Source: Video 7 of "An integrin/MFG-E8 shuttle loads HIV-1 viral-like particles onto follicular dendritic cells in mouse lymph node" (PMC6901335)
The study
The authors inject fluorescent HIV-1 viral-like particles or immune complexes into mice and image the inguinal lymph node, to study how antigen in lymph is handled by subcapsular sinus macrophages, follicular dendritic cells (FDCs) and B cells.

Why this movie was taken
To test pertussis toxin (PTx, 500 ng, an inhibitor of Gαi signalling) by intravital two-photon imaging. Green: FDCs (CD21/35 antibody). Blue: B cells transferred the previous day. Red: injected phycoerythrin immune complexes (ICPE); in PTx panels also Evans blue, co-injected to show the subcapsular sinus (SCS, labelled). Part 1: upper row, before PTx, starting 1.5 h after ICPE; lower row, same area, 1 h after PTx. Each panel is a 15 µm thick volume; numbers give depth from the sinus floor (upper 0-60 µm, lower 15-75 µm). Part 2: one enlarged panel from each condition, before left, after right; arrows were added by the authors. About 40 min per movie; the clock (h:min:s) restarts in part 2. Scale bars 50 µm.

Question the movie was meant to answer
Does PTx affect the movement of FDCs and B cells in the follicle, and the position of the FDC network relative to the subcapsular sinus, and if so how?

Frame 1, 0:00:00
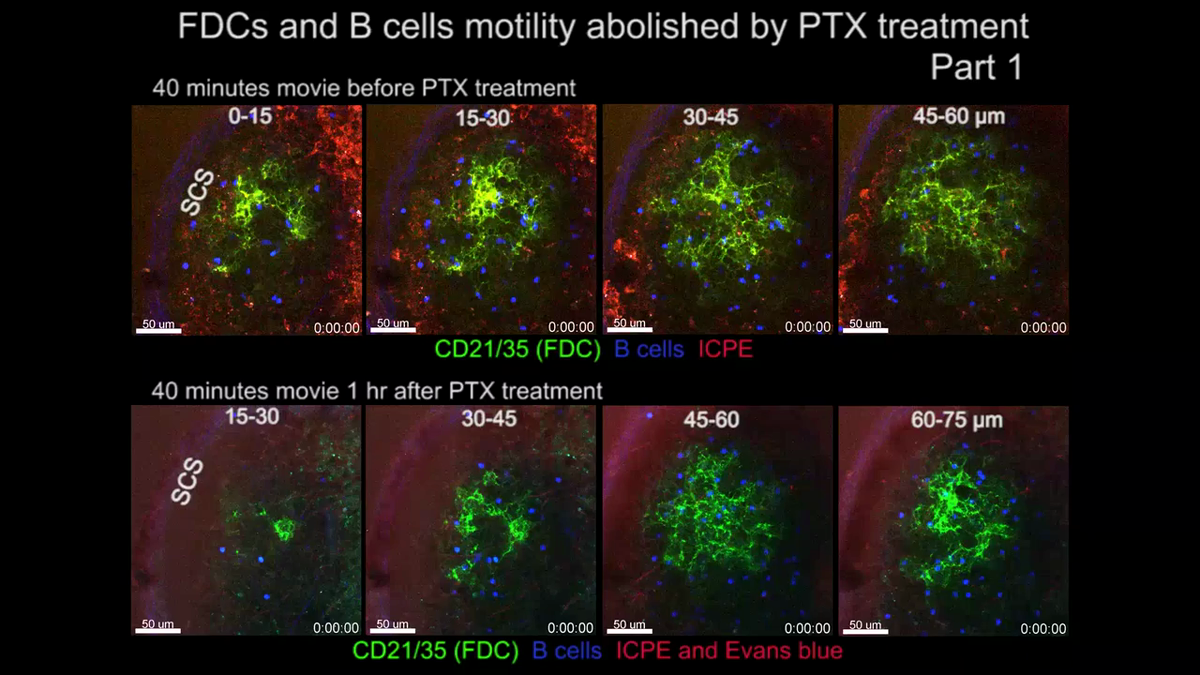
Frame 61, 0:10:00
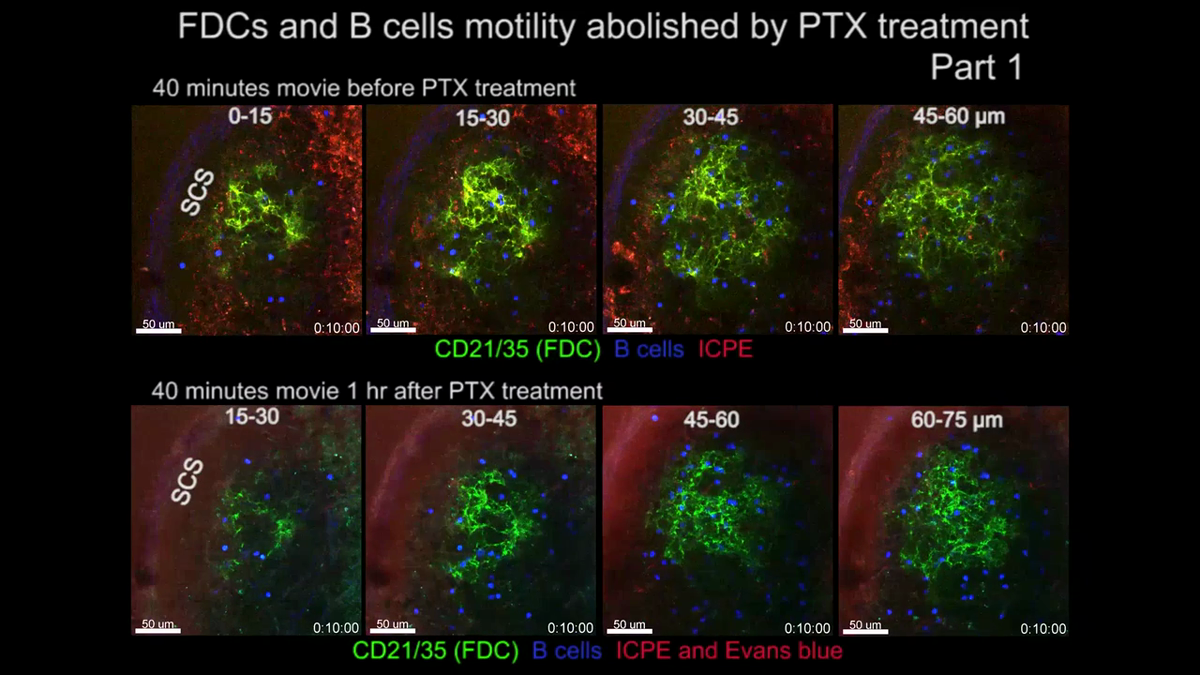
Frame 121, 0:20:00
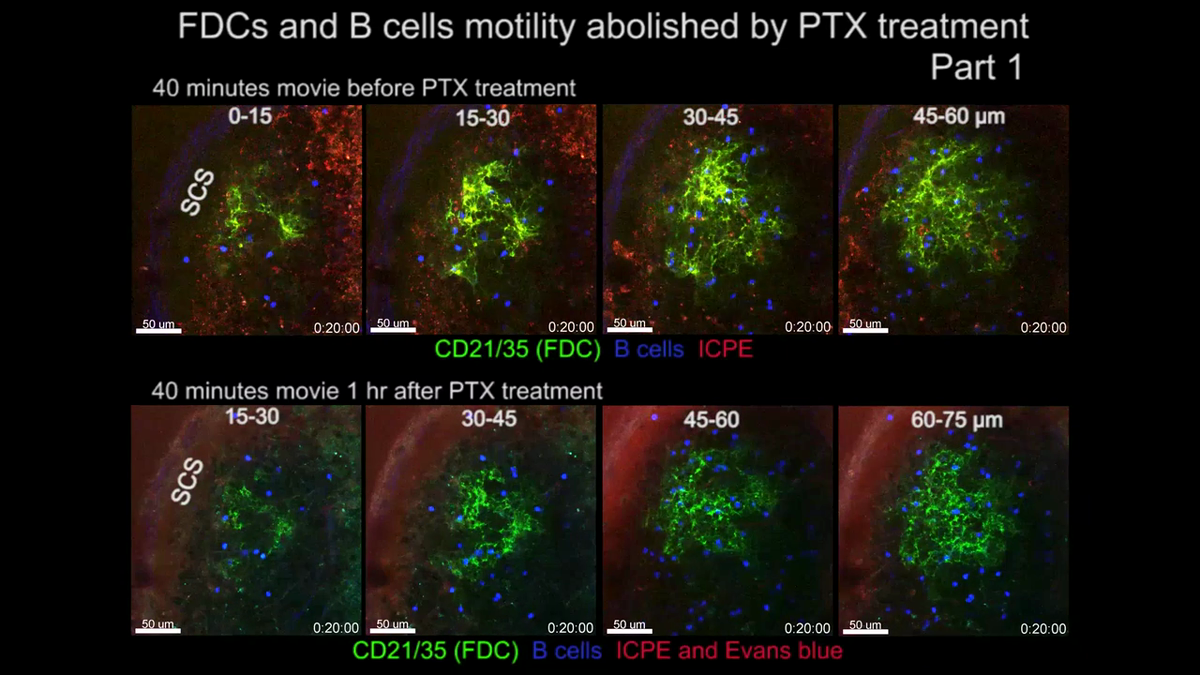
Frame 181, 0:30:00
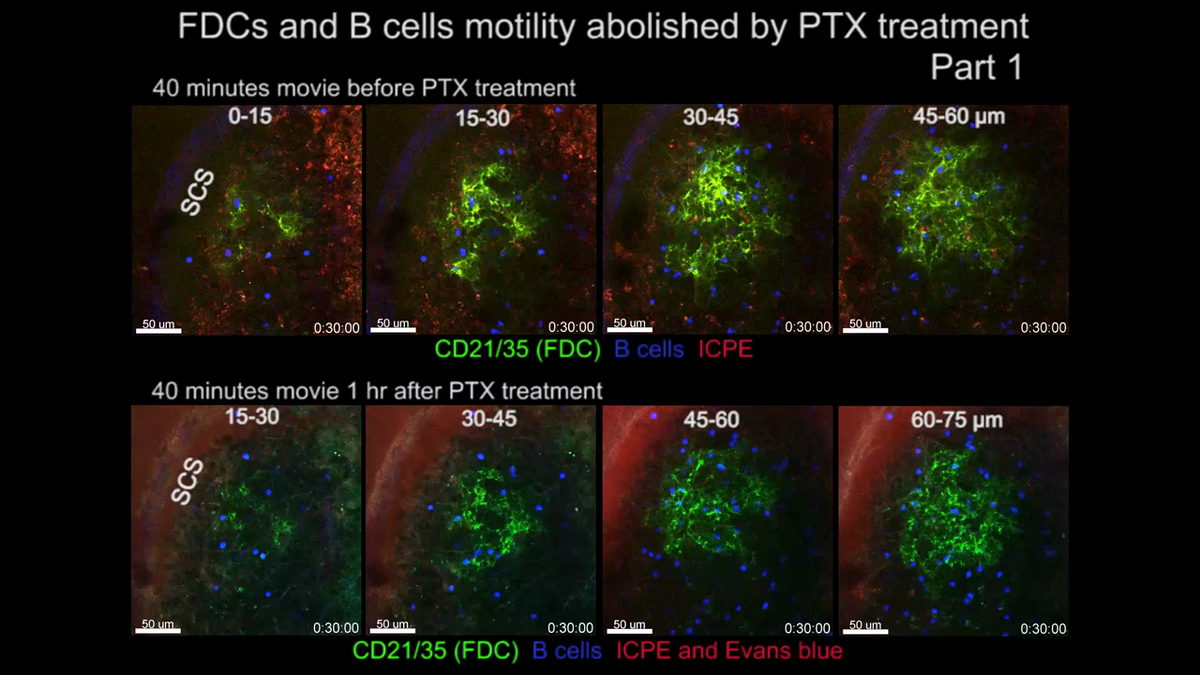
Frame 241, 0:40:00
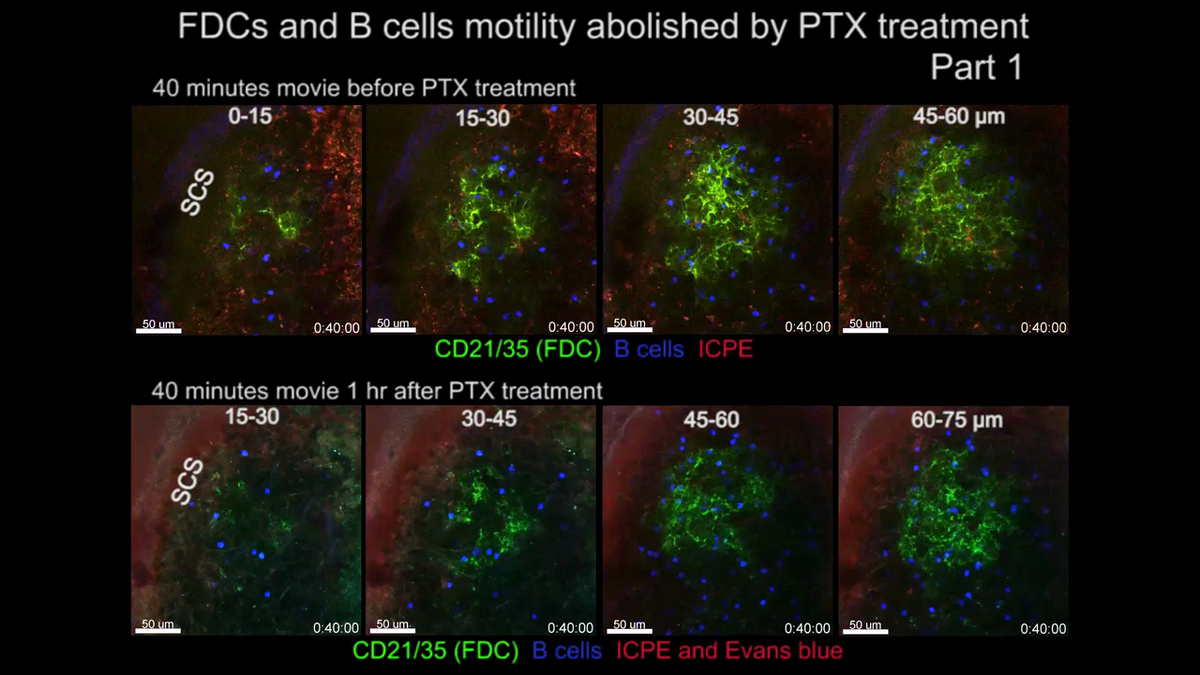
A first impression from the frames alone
FDC processes remodel locally within minutes and become quieter after PTx. Seen: loops, bridges and gaps in the untreated mesh change within minutes beyond the common drift, while deeper PTx meshes hold their arrangement better; the earlier notes estimated about a halving. Known: FDCs are usually treated as immobile. Inference: processes may be actively dynamic through Gαi, or pushed by crawling B cells that PTx stops. The movie cannot separate these and has no vehicle control.

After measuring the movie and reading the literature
Antigen-holding cell meshwork calms after pertussis toxin, incompletely
In one mouse lymph node, the branching net of follicular dendritic cells reshapes within minutes and mostly reshapes more slowly after pertussis toxin, but the untreated net also calms by itself during filming, so the film cannot show that the toxin is the cause.

The causal part cannot be tested here: there is one node, no vehicle, no time-matched untreated film and no second toxin film. What follows concerns what is seen.

Follicular dendritic cells hold antigen on a branching net through which B cells crawl. The first reader saw that net reshape within minutes, and about half as much after pertussis toxin. Reshaping beyond rigid drift is real: untreated layers lose 13-17% of their likeness in two minutes, toxin-treated layers 6-8%. Untreated nets in five of five clips from Videos 5 and 6 also remodel. At matched depth and film quarter the net changes more slowly after toxin in 11 of 12 comparisons, and matching contrast and noise leaves this in place. Local flow after removing affine deformation is 0.3-0.5 um/min before and about 0.2 after, against a noise floor near 0.1. So the net is quieter, not still.

Three results cut the halving down. All four untreated layers calm during their own film, 1.7 to 4.8 fold, with no toxin present. At 15-30 um the second half shows no difference, and its last quarter is reversed. Two of four treated layers speed up at the end. Early areal strain in the untreated panel suggests settling tissue. Calming within a session occurs in four of five other untreated clips, but not in Video 6, so it is no general rule. Fitted focus drift explains little, though 15 um slabs limit that test.

Is the net pushed by B cells? Labelled B cells slow after toxin too, but in the untreated film they keep their speed while the net calms about threefold. Net beside a labelled B cell changes no more than the same place at other times; a one-micron push would have been seen, half a micron barely. Most B cells are unlabelled, so pushing is weakened, not excluded. FDC-intrinsic Gαi signalling is untested.

The source paper already says that FDC and B-cell motility was 'abolished', and concedes that toxin reaches all nearby cells. Its Figure 6 and both supplements plot no before-and-after process dynamics. Local FDC motion is known in human adenoid (PMC9643435), and dendrite shape changes in mouse nodes (PMC4358226).

The finding is a milder, quantified version of the paper's own claim. What remains new are cautions about session time and about equating net motion with B-cell crawling. A vehicle-injected node filmed in the same order would decide it.

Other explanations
R1. Session settling, focus and time explain nearly all of it (about 35%). For; no second-half difference at 15-30 um. Against: in-plane drift is similar at the start (3.3 and 3.1 um per 10 min) but change differs about threefold; fitted z drift in untreated is 0.75-1.5 um per 2 min and correction recovers at most about 0.02 NCC. The z estimator recovers known shifts of 1.5, 3 and 6 um, which cost only 0.003-0.13 NCC, but on interpolated 15 um slabs, so finer z structure is untested. The static red corner keeps its NCC in the untreated film (0.90 to 0.89). Second-half gap at 30-60 um persists.
Within (a), mechanism is open:
R2. B cells push passive processes. For: both slow after PTx; FDC and lymphocyte speeds correlate in PMC9643435. Against: untreated mesh change falls about threefold while labelled B cells hold or gain speed; PTx mesh change rises at the end while B cells stay slow. Mesh 4-8 um from labelled B cells changes no more than at sham times (0.137 and 0.133, sem 0.01); an added 1 um push would be seen (0.197), 0.5 um barely (0.148). Most B cells are unlabelled: weakened, not excluded.
R3. FDC-intrinsic Gαi motility: no test here separates it from R2.
R4. CD21/35 on B cells makes moving outlines. Rim excess around labelled B cells outside the mesh is small (34.7 and 31.2 grey levels); inside the mesh untested.
R5. Signal-to-noise: rejected as the main cause.
R6. Other effects of the PTx/Evans blue injection: untestable here.

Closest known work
Nearest: PMC6901335 (source, opened): the same claim, qualitative and stronger ('abolished').
PMC9643435 (opened): optical flow of CD35+ FDCs in live human adenoid; 'localized and pulsative', about 0.27 um/min, correlated with lymphocytes within 8 um. Same: local FDC motion of similar size and the coupling idea. Differs: human explant, no PTx.
PMC4358226 (opened): mouse LN intravital; FDC-associated structures show no displacement 'despite occasional shape changes of their dendrites'. Same: local remodelling. Differs: no rate, no Gαi block.
PMC12410774 (search result only): 4D lymphocyte movement in human nodes; not opened.
Left as new: only the numbers for this film (reduced, not abolished; the untreated film slows by itself; mesh calming not parallel to labelled B-cell speed).

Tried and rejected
First masks for U0 and P15 caught the static SCS label; the first Video 5 left-clip value (0.016-0.005) was probably static overlay; both redone. Slab-interpolation z correction hardly changed NCC. Red corner as a reference across conditions: unusable, Evans blue fills that channel after PTx. Spatial coupling to labelled B cells: none found, sensitivity checked. 'All untreated sessions quieten': dropped after Video 6. Eight literature searches found no direct precedent for PTx on FDC processes other than the source.

